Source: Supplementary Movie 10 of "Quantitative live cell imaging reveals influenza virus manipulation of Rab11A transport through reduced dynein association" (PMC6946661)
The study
The authors use fast dual-view light-sheet microscopy (diSPIM) to film and track, in 3D, Rab11A-marked recycling endosomes and influenza viral RNA complexes in living human A549 lung epithelial cells, and test how drugs that remove the cytoskeleton and infection with respiratory viruses affect their motion.

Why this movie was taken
It is the sample dataset for influenza B virus (IBV), to be compared with uninfected cells and cells infected with other viruses. One A549 cell stably expressing GFP-Rab11A (white/grey puncta) was infected at MOI 3 and imaged 8 h after infection at 37 °C. The white rectangle is the coverslip plane. Later frames add a labelled nucleus (blue) and computed tracks, labelled "tracks > 3 µm"; red spheres are probably detected spots. In the study's workflow movie, tracks run from blue (early) to red (late); the same code is likely here. Single-colour volumes are about 0.7 s apart; the printed clock runs from 0 to about 418 s. Some playback frames repeat. Scale bar 5 µm.

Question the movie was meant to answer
How do Rab11A puncta move in a cell infected with influenza B virus?

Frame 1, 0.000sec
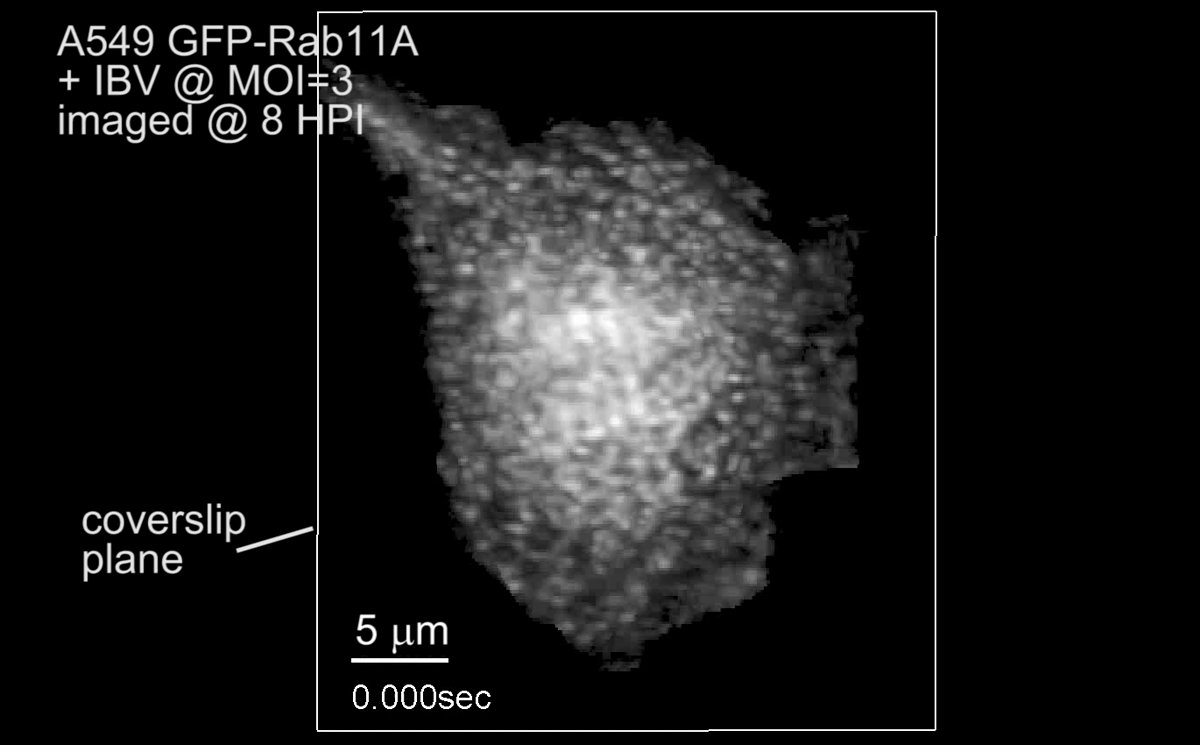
This A549 lung epithelial cell carries recycling endosomes marked by GFP-Rab11A, a small GTPase that in its GTP-bound form recruits motor adaptors to these membranes. Normally, Rab11A endosomes gather near the microtubule-organizing centre and return internalized receptors and lipids to the plasma membrane. They make long runs on microtubules through dynein and kinesins, shorter moves on actin through myosin V, and jiggle in confinement between runs. Influenza viruses exploit this route: in influenza A, newly made viral ribonucleoproteins leave the nucleus and bind Rab11A through the viral polymerase, riding toward the budding sites, and other work reports that this slows or disorganizes Rab11A transport. The movie asks how the puncta move in an influenza B-infected cell.

At 8 h after infection, a time when viral RNA export is probably under way, the cell is still spread, about 25–30 µm across, with a tapering process. Discrete Rab11A puncta fill the cytoplasm out to the margins, so the compartment has not collapsed into a few large clumps. Rab11A signal is densest over the cell centre, consistent with a pericentrosomal recycling pool, although the greater cell thickness there also adds signal in this 3D view. Neither viral RNA nor motion can be read from this frame, so it sets only the starting distribution.

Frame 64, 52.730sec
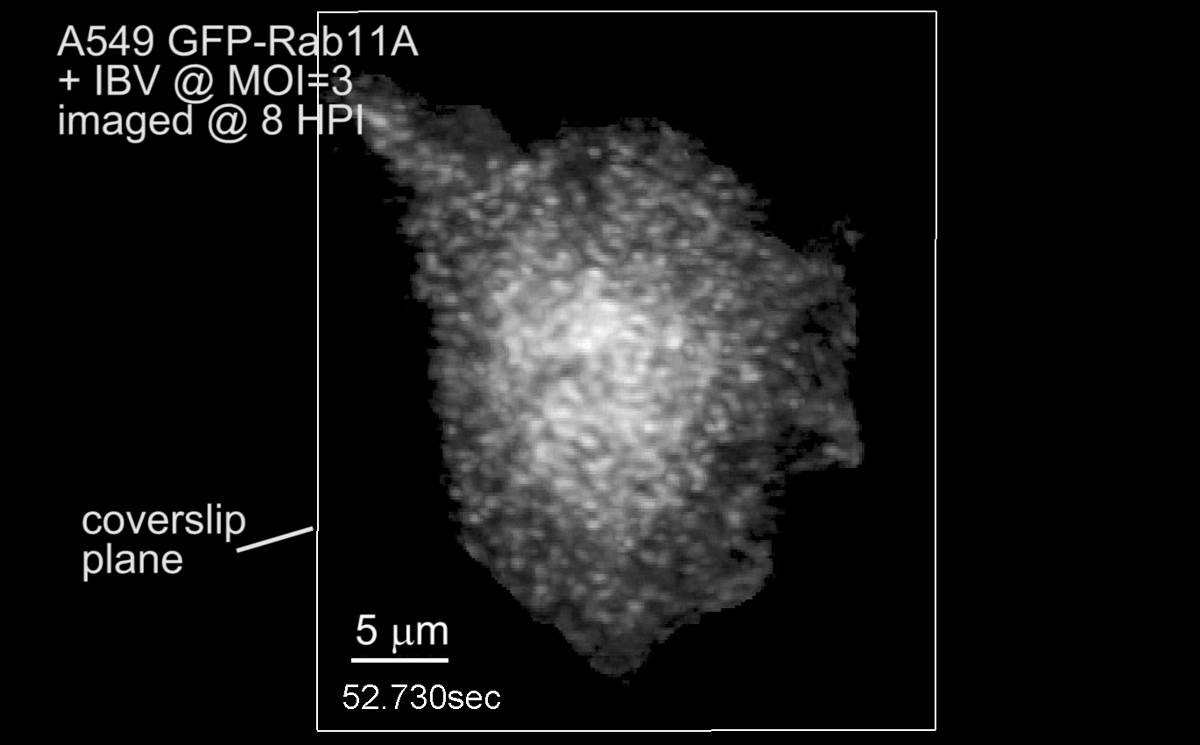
The Rab11A compartment keeps its layout while its endosomes shift gradually. Over about 53 s the dense central pool stays put and puncta still fill the cytoplasm to the margins. Outside the pool, roughly half of the fine pattern still matches after 8–9 s, and little of it after 53 s. There is no net collapse toward the centre or dispersal from it.

Half a match corresponds to an average offset of only about 0.3 µm. Either most endosomes wander by a fraction of a micrometre in that time, or a large share stays almost still while others leave. A motor-driven endosome at about 1 µm/s could cross several micrometres in 9 s, so continuous fast running cannot be the usual state here; brief runs by a minority would hardly alter the overall pattern. Finding those runs needs the sub-second tracking.

The cell body stays spread and anchored. Gaps in its thin side lobe shift and enlarge, and the flat margin beside the process becomes poorer in distinct puncta. Local endosome departure or modest edge remodelling could explain this, but signal in such thin regions lies near the detection limit.

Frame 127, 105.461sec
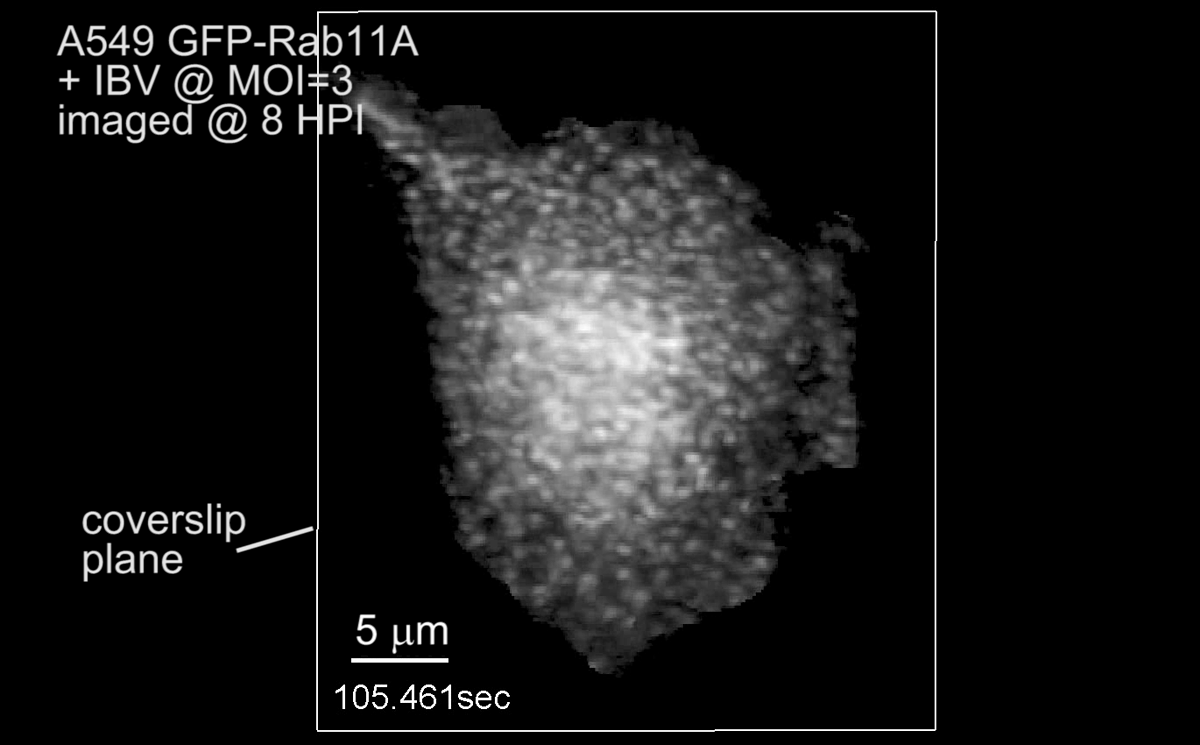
The Rab11A compartment holds its steady layout through a second 53 s: the dense central pool stays in place, puncta still fill the periphery, and the fine pattern keeps turning over gradually, with about half of it still matching after 8–9 s. Local confinement or a mixture of paused and moving endosomes would both preserve this layout.

The clearest local change is in the tapering process, where Rab11A signal shifts from a broad, patchy band to narrower streaks along its axis, reaching toward the cell body from about 80 s onward. A similar streak formed there briefly near 35 s, so endosomes seem to line up repeatedly on the same path. That favours a microtubule bundle, which commonly runs along such processes, over a single merging event, although a short-lived tubule of recycling membrane remains possible. The streak gives no travel direction.

At the pool's lower flank toward the side lobe, a short hooked structure becomes recognisable from about 75–80 s and stays in place to the end of the interval, an example of long confinement. The side lobe remains patchy with shifting gaps. Its straight outer borders never move, which suggests that they are limits of the selected volume, so small changes at the edge say little about retraction or protrusion.

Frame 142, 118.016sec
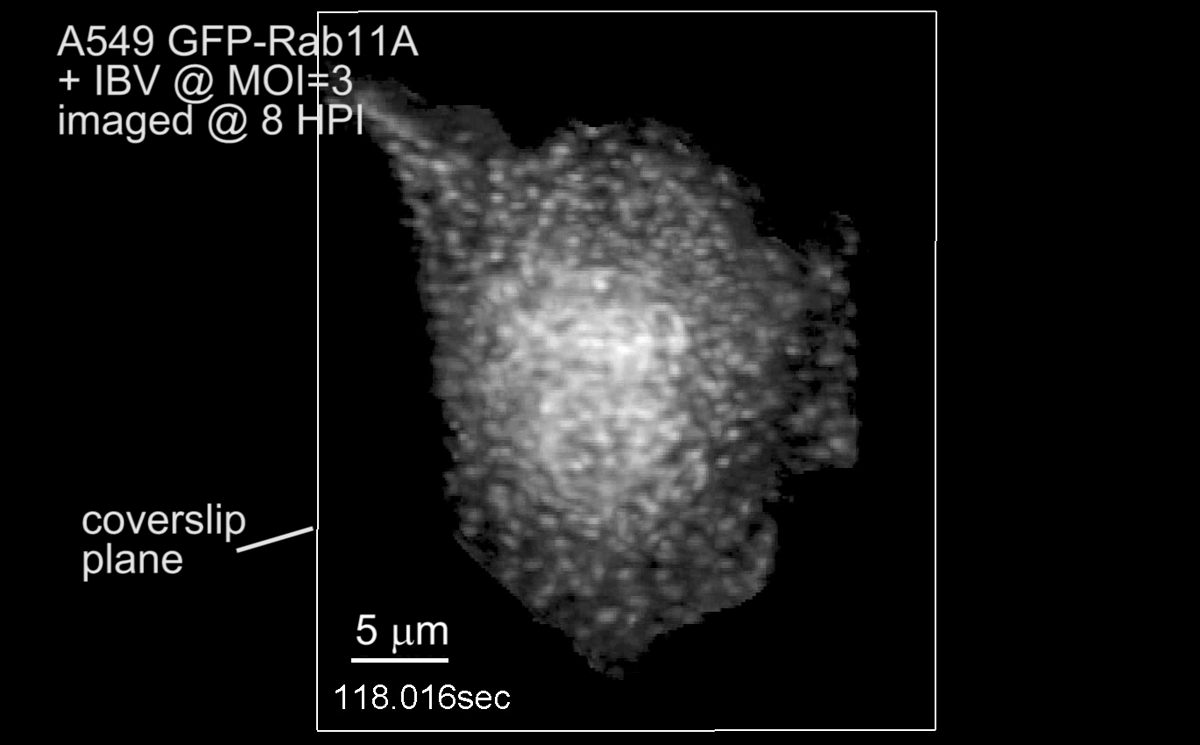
Several Rab11A structures now hold their positions well enough to recognise, a clear sign of local confinement in this cell. A bright punctum at the upper border of the central pool stays in nearly the same place for at least the last 6 s, and the short, hooked structure at the pool's lower flank persists throughout these 12.5 s, having been there since about 75–80 s. An endosome making sustained runs at 1 µm/s would have moved several micrometres, so these are probably tethered, pausing or jiggling. They are not isolated exceptions: about half of the peripheral pattern also still matches after these 12.5 s.

At the pool's flank facing the side lobe, Rab11A signal resolves over the last several seconds into a loop roughly 1–2 µm across. It could be a curved recycling tubule, an enlarged vacuole or puncta aligned by chance in projection.

In the process, the outer streak persists while its inner end breaks into puncta, which favours aligned endosomes over one continuous tubule there.

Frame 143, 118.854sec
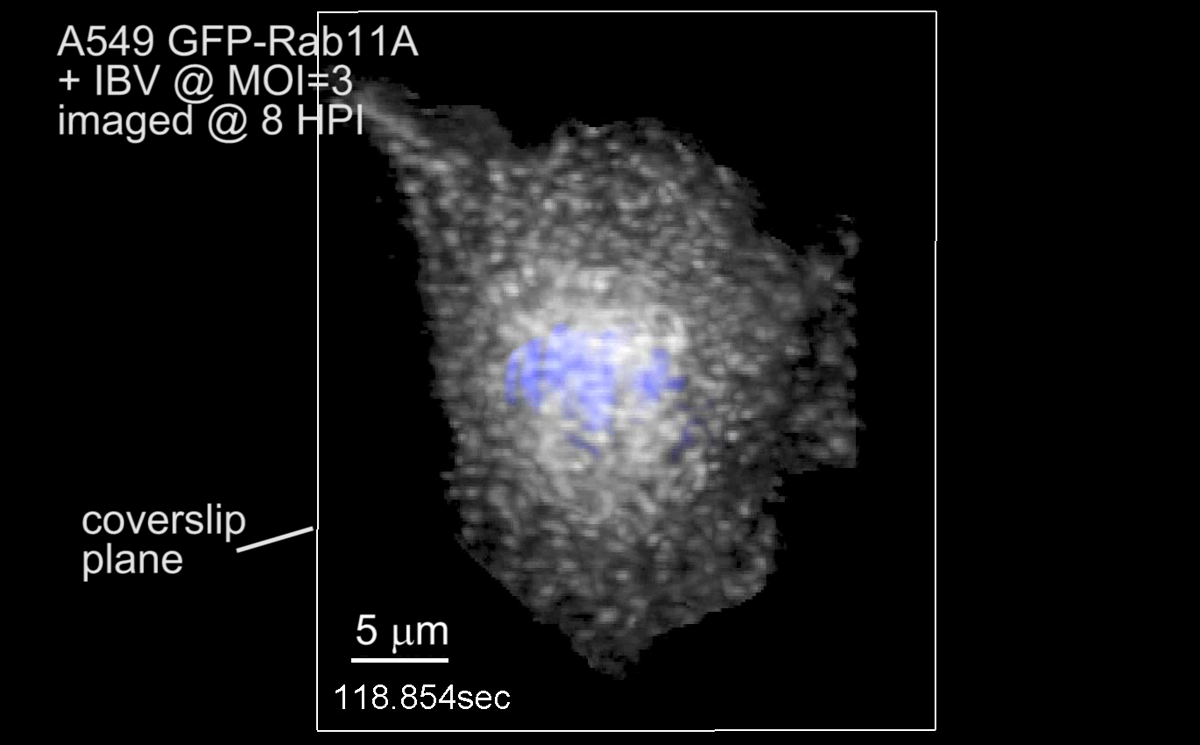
The nucleus, now added to the display, turns out to lie within or beneath the dense central Rab11A pool. Its appearance is not a cellular event, and its patchiness probably reflects overlying Rab11A signal or incomplete rendering, not nuclear fragmentation. I should therefore correct my emphasis on a pericentrosomal pool: much of this signal may come from endosomes layered around and over the nucleus, where cells are usually thickest, and no centrosome is marked here. The arrangement puts many recycling endosomes close to where influenza RNA is copied and exported, but no viral RNA is labelled, so loading cannot be seen.

In this 0.84 s step, the punctum at the pool's upper border, the loop and the hooked structure all stay put. Most peripheral puncta do much the same: their pattern matches closely across the step, as expected for an average shift of only 0.1–0.2 µm. Sustained runs at 1 µm/s are therefore not the usual state at this instant. The loop has now survived another step, which makes a chance alignment less likely, though too little time has passed to rule it out.

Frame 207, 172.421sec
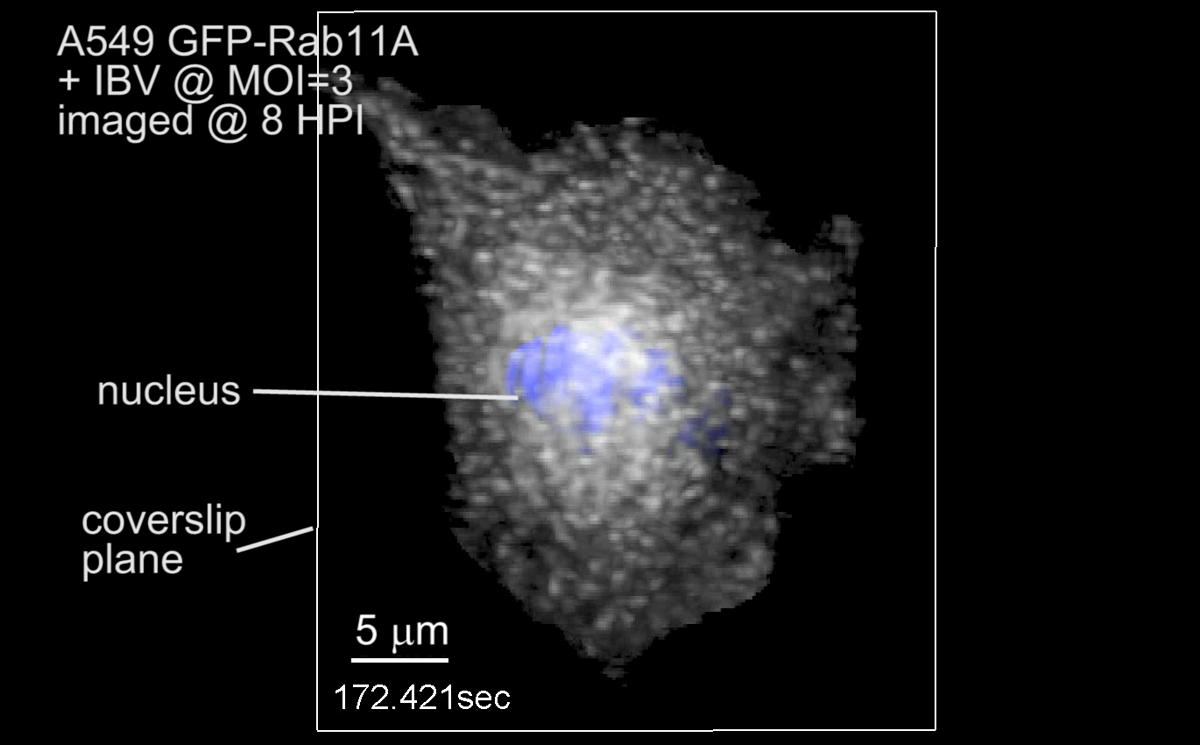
The Rab11A compartment again keeps its overall layout, but the structures that held still earlier do not last. The loop at the pool's flank is still suggested by a curved band for roughly 18–25 s, then can no longer be recognised. The hooked structure below changes into a short rod and is lost at about 150 s, after holding its place for about a minute or slightly longer. Their confinement was therefore long but temporary, not permanent anchoring; tubule remodelling, departure of endosomes or a turn out of the line of sight could each end it.

The upper border of the perinuclear pool stays sharp until about 135 s and then softens into a more graded edge, which may reflect local spreading of endosomes, though declining image contrast could contribute. In the process, the single streak gives way to a broader, broken band, arguing against a stable tubule. The nucleus stays in place, so whole-cell drift does not explain the reshuffling around it.

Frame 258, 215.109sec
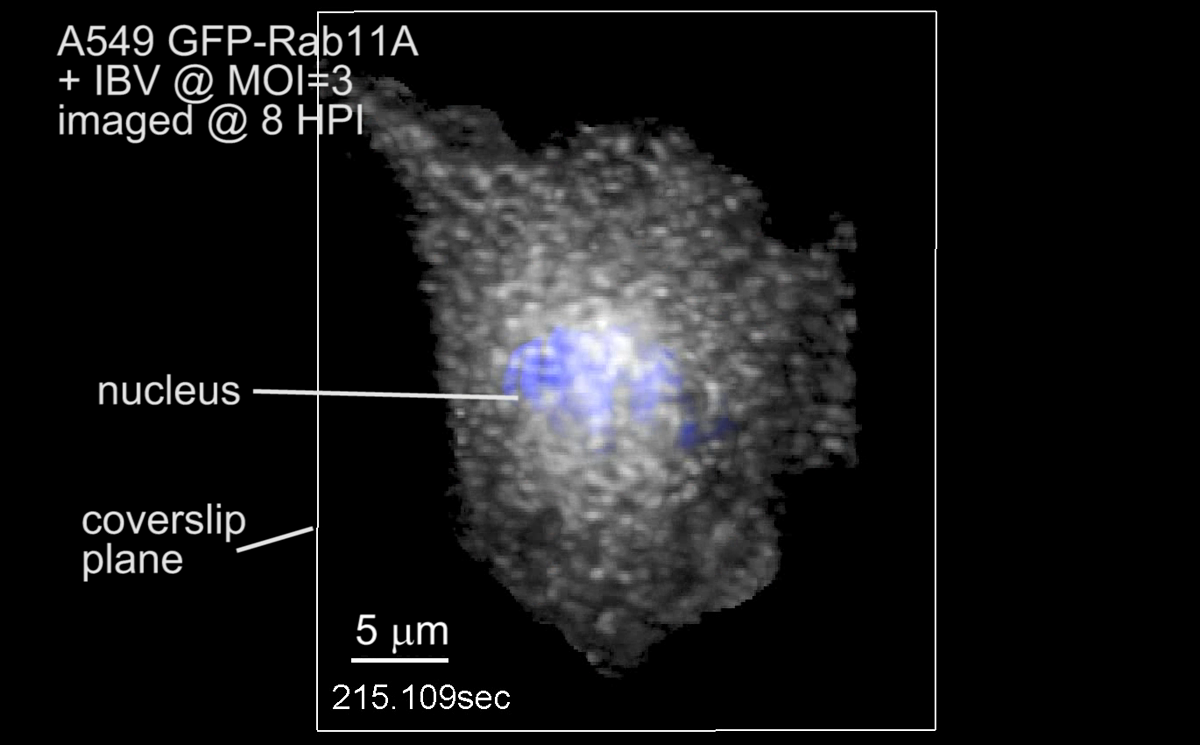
The Rab11A compartment remains in a steady state for another 43 s, with endosomes still spread to the cell margins and the densest signal around the nucleus. Between samples 7–9 s apart, at least half of the fine pattern persists, and no coherent inward or outward stream emerges. Many endosomes are therefore confined on this time scale, while short runs that cancel out could account for the rest; the layout alone cannot show how influenza B affects motility.

A bright, slightly curved rod of Rab11A beside the nucleus, facing the side lobe, forms by about 195 s and holds its place to the end, for some 20 s. It could be a stretched recycling tubule or a row of endosomes tethered on one track. In the perinuclear pool, the signal at the upper nuclear border gains only a few per cent, and other local gains and losses are of similar size or patchy, so neither spreading nor collapse onto the nucleus is evident.

The nucleus keeps its position and outer limits while the gaps in its visible surface vary, which supports shifting overlying Rab11A signal over nuclear fragmentation. In the process, puncta remain broken up with dark gaps, with only short streaks at its base.

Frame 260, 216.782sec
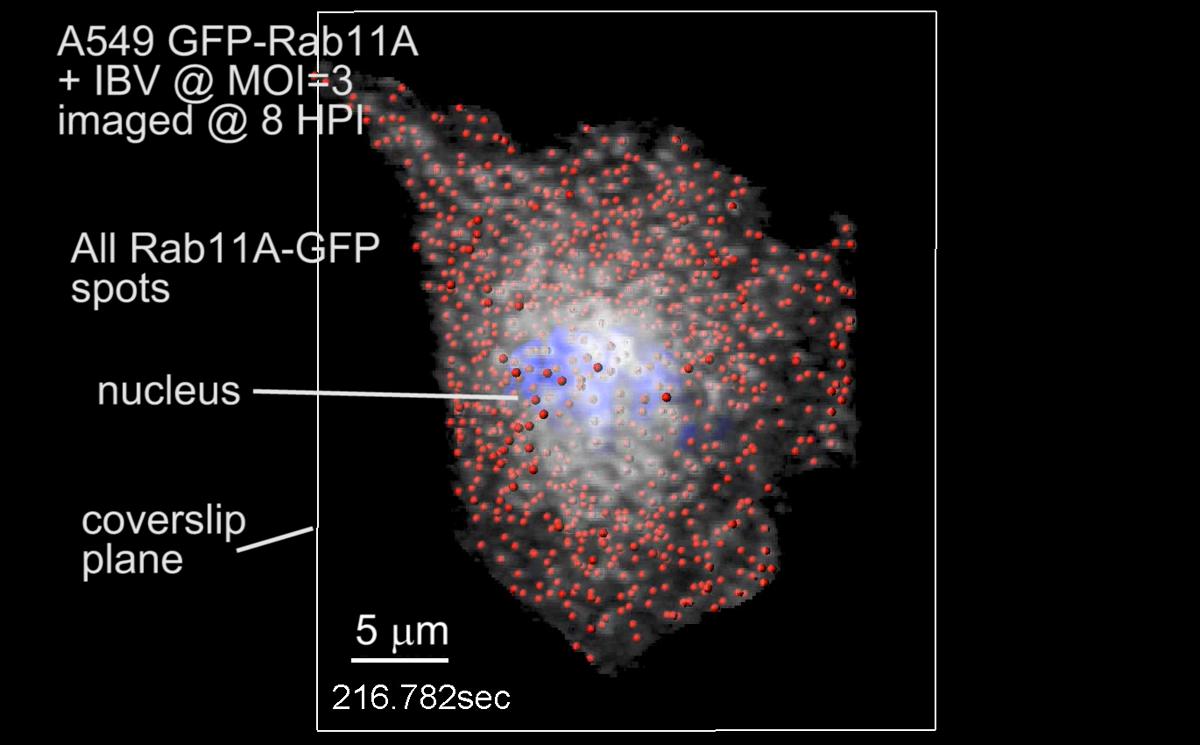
The Rab11A recycling compartment in this infected cell is spread across many hundreds of separately detected structures, roughly 700 visible in this projection, and it does not shift as a whole in 1.7 s. The newly marked spots reach the cell margins, the side lobe and the tip of the process, so recycling membrane is available almost everywhere near the plasma membrane. Their spacing along the process fits separate endosomes, although spot detection would also break a tubule into points.

Distinct spots are only about half as dense over the nucleus as elsewhere, although Rab11A signal is brightest there. My suggestion that stacked endosomes explain that brightness is therefore unproven: diffuse Rab11A, packing too tight to resolve, or spots buried in the rendering are alternatives.

Neighbouring spots typically lie only about 0.5 µm apart in projection. An endosome running at 1 µm/s would pass its neighbour's position between volumes, so 3D position is needed to keep identities straight. These spots give positions only, and do not yet show how influenza B affects movement.

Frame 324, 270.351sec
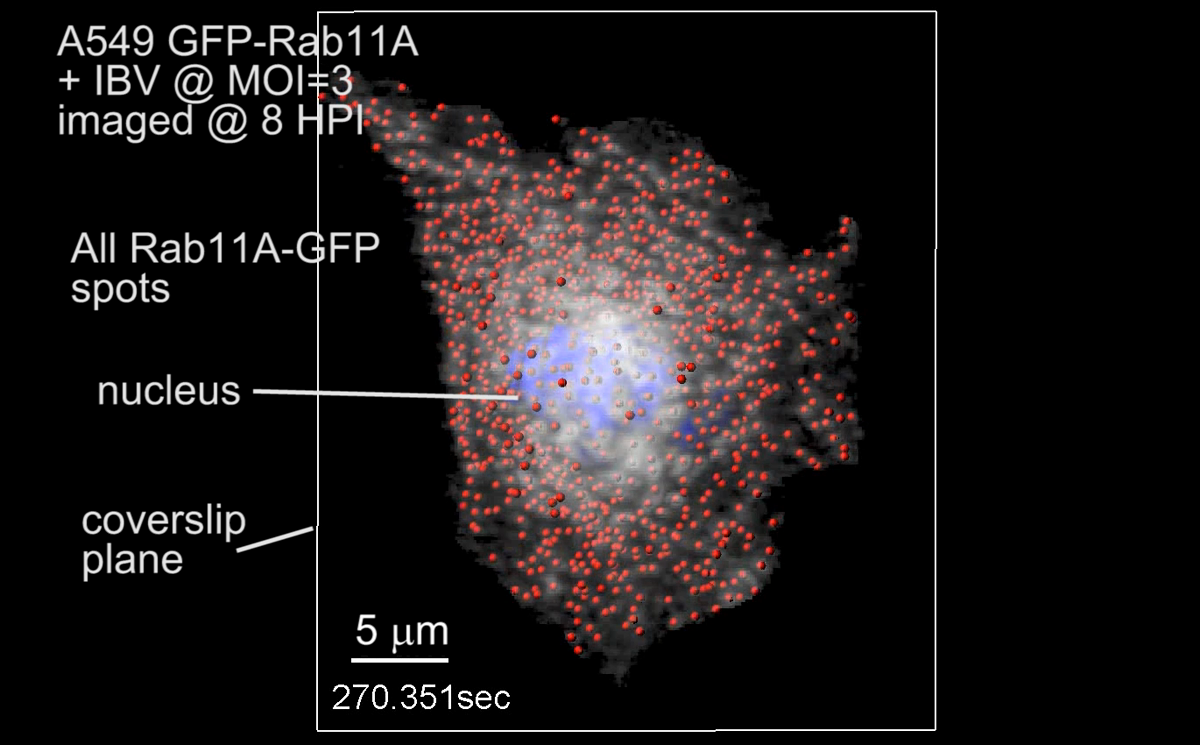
Recycling endosomes in this infected cell divide into many that barely move for several seconds and others that leave their places, while the broad Rab11A network is maintained. Over 54 s, detected structures continue to reach the process, side lobe and flat margins, in nearly constant numbers and with no collective drift toward or away from the nucleus. About a third of spots still have a counterpart within 0.25 µm after 8 s, beyond what chance overlap gives, and about 15% after half a minute. Confinement therefore often lasts seconds and then ends. Small groups, such as one beside the nucleus near 234 s, are not maintained in the next sample, so no large-scale aggregation is evident.

Spots are present over the nucleus throughout, muted by the surrounding rendered signal and about half as dense as elsewhere. That fits discrete endosomes layered over the nucleus, although diffuse Rab11A may still contribute.

A small bright Rab11A focus at the nuclear border nearest the upper cell body gains contrast and is settled there by about 240 s, with a detected spot at its core that stays in place. A tethered endosome, a tight cluster or membrane gathered near the centrosome would all look like this. Spots that vanish from one place cannot be matched to arrivals elsewhere, so run lengths remain unknown.

